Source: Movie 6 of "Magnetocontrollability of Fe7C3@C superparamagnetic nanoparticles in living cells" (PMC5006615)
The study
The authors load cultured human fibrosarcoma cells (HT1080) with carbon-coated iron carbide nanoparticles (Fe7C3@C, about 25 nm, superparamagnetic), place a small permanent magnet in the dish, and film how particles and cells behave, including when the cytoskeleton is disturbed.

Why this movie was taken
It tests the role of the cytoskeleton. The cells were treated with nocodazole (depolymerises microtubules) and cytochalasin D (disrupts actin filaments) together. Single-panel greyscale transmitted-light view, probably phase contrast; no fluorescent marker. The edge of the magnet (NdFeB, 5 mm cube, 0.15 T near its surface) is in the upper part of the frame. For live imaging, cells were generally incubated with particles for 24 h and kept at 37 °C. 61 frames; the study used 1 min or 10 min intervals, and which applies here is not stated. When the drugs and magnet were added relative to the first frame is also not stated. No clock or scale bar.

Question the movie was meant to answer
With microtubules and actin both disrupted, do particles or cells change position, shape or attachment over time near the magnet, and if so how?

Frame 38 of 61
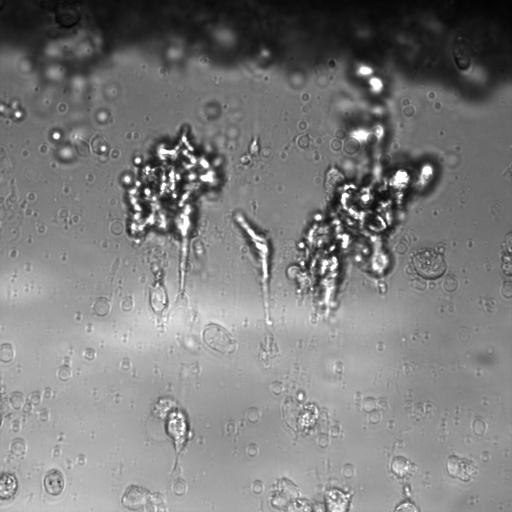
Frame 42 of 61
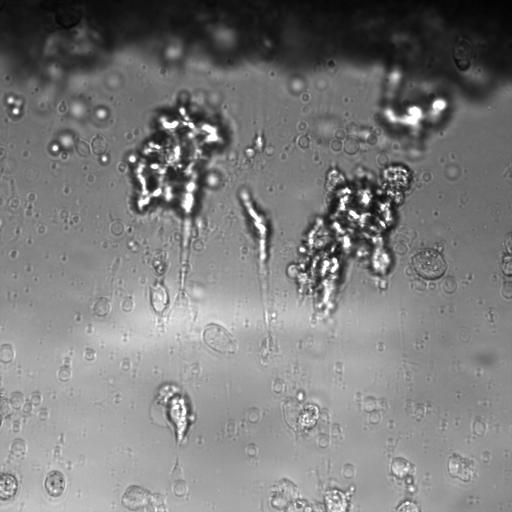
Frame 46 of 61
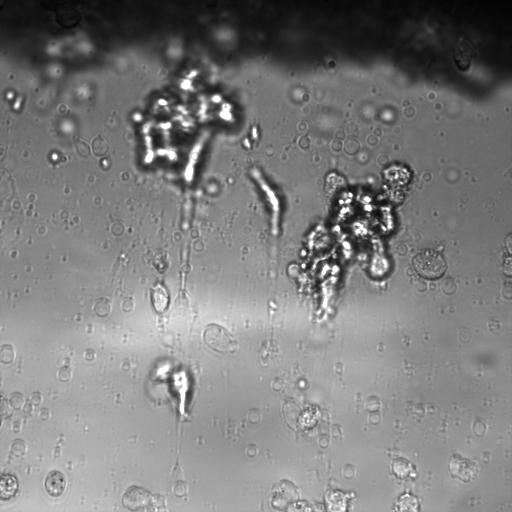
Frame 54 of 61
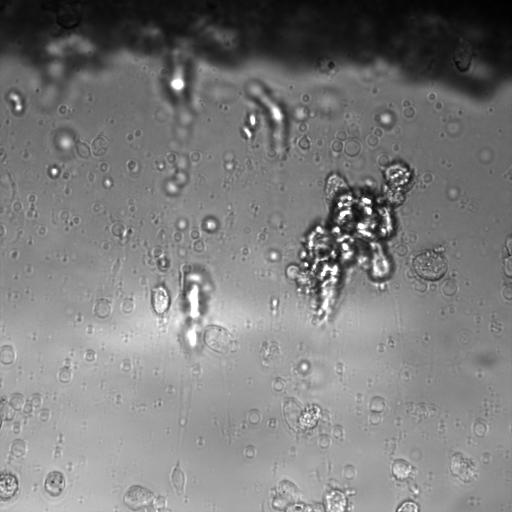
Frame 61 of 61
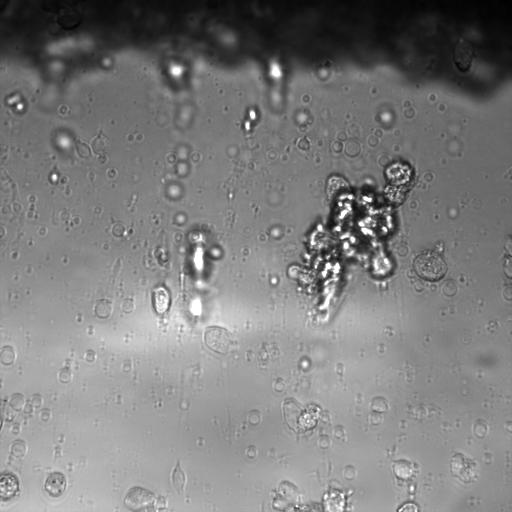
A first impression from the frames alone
A round body travels steadily away from the magnet while cells beside it move toward it. Seen: a single sphere, near the clump's rear around frame 42, shifts away from the magnet in frame after frame, becomes sharper around frame 54, and lies against the pair's leading end by frames 57-61. Its motion is sustained and directional, unlike jitter. Inference: it may be a particle-poor bleb or vesicle carried by return flow or convection, or sinking back into focus. A more speculative option is negative magnetophoresis, with a particle-poor body displaced from medium enriched in free nanoparticles near the magnet. Each option tells something different about what moves the cells.

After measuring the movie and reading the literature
Loose round bodies drift away from the magnet
While drug-treated, magnetically loaded cells are pulled toward a magnet, one small round body beside a departing clump, and five other loose bodies that we followed in the same movie, drift slowly the other way; why they do so was not tested, and slow fluid flow or unseen strands fit better than repulsion by the magnet.

The cause is untested: this file has no inert beads, dummy block or clock, and the one test of a shared flow that I could run, common frame-to-frame steps, came out negative.

What is seen is solid. Cells loaded with magnetic particles and stripped of microtubules and actin are pulled toward a magnet at the top. One small sphere goes the other way. It is present in 20 of 20 frames from 42 to 61, moves 72 pixels away from the magnet at a mean of 3.8 pixels per frame, sharpens gradually, and ends beside the leading end of the advancing pair. The dish does not drift. The motion is uneven, with pauses and jumps of 10-13 pixels, so 'steadily' is too strong.

The sphere is not alone. Five more hand-followed bodies move away at three other places: two in a lane at far right, two near x=230, and one at the left that first moves toward the magnet, waits and then comes back. All six were picked because they move away, so this is not a rate. Other bodies hardly move or go toward the magnet. Focus change was measured in only two of the six.

Two explanations remain close. In the first, slightly preferred, loose fragments are carried outward by a slow flow that differs with height, and some settle. Bodies far from the clump, successive bodies in one lane and the single reversal fit this. In the second, the bodies hang on fine strands drawn out by departing cells. Visible strands do bead behind two departing cells, as broken retraction fibres are known to do (PMC7617726). If frames are 1 min apart, the shorter interval in Methods, free micrometre-sized spheres should wander several micrometres sideways per frame, yet these wander about a pixel or less. That favours strands, or means that frames are closer together than stated. Against strands, none is visible at the target. Pixel size is my assumption.

Repulsion from particle-rich medium, known in concentrated magnetic fluids (PMC6915689), is unlikely but not excluded; the left body's return over the same positions speaks against it, on one body.

The paper reports movement toward the magnet only. Its Fig. 7 shows unloaded cells staying put after EDTA, which counts against a general outward flow there. Four other movies opened cannot test the effect. The observation is real but probably ordinary debris transport, useful mainly as a caution when reading motion in this dish as magnetic force.

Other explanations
1) Bodies held on thin retraction fibres, membrane tethers or debris strands and drawn back as these slacken: about 35%. For: visible strands behind the left clump and the elongated cell break into beads; fixed x lanes; jerky steps; very small cross-axis scatter. Against: no strand at the target in averages that do show the two known strands; no anchor seen.
2) Local displacement by the departing clump or advancing pair: about 8%. For: the target's reversal coincides with the clump's departure. Against: the x=452 and x=58 bodies move away without either close by.
3) Settling alone with oblique optics: about 6%. For: sharpening in 2 of 6. Against: speeds differ between bodies and some move the opposite way.
4) Negative magnetophoresis in residual free particles: about 5%. For: direction; my rough upper bound (all 20 ug/ml still free, about 120 emu/g and 16 T/m assumed) gives a few um/min, so size does not exclude it. Against: 1 of 6 bodies goes toward and then away over the same positions, which a constant repulsion does not give; free particles should be depleted after 24 h.
5) Different bodies linked by eye: about 1% within frames 42-61; a real risk before 39.
The rest (about 2%) is unassigned.

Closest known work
Nearest opened: PMC5006615, the same magnet set-up; it reports loaded cells moving toward the magnet and unloaded cells staying. Left as new: some loose bodies move away, in one movie.
PMC6915689 (opened in passages): review; diamagnetic particles and cells are repelled from a magnet in ferrofluid. Same direction; differs in deliberate magnetic fluid and microchannel flow.
PMC7617726 (opened in passages): review; broken retraction fibres pearl into beads on a string. Like the beads seen behind the clump; not a drift away from a magnet.
PMC11164922 (opening only, not opened): positive and negative magnetophoresis in one device.
Searches on magnet-induced convection and on dragged cells leaving vesicles gave no direct match; a limited search of open papers.

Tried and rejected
Stage drift rejected. The first tracker lost the target at frame 54 and locked on background; replaced. Common-step test: negative. Line search: no strand at the target, known strands found; a far-right average showed no clear strand either, and has no positive control there. Lane x=452 backtrack before 39 jumped to a passing clump; discarded. Left-body widths in a check came from an off-centre seed; not used; path re-seeded in a check. Two of three static landmarks hopped; the valid one gives step SD 0.5 px across and 0.2 px along. The automatic scatter comparison does not separate moving from static tracks (medians 1.0-1.2 px), so small scatter rests on the hand-seeded tracks. Withdrawn from my first draft: that most bodies sharpen, and that a body shifts 50 px without focus change; neither was measured.

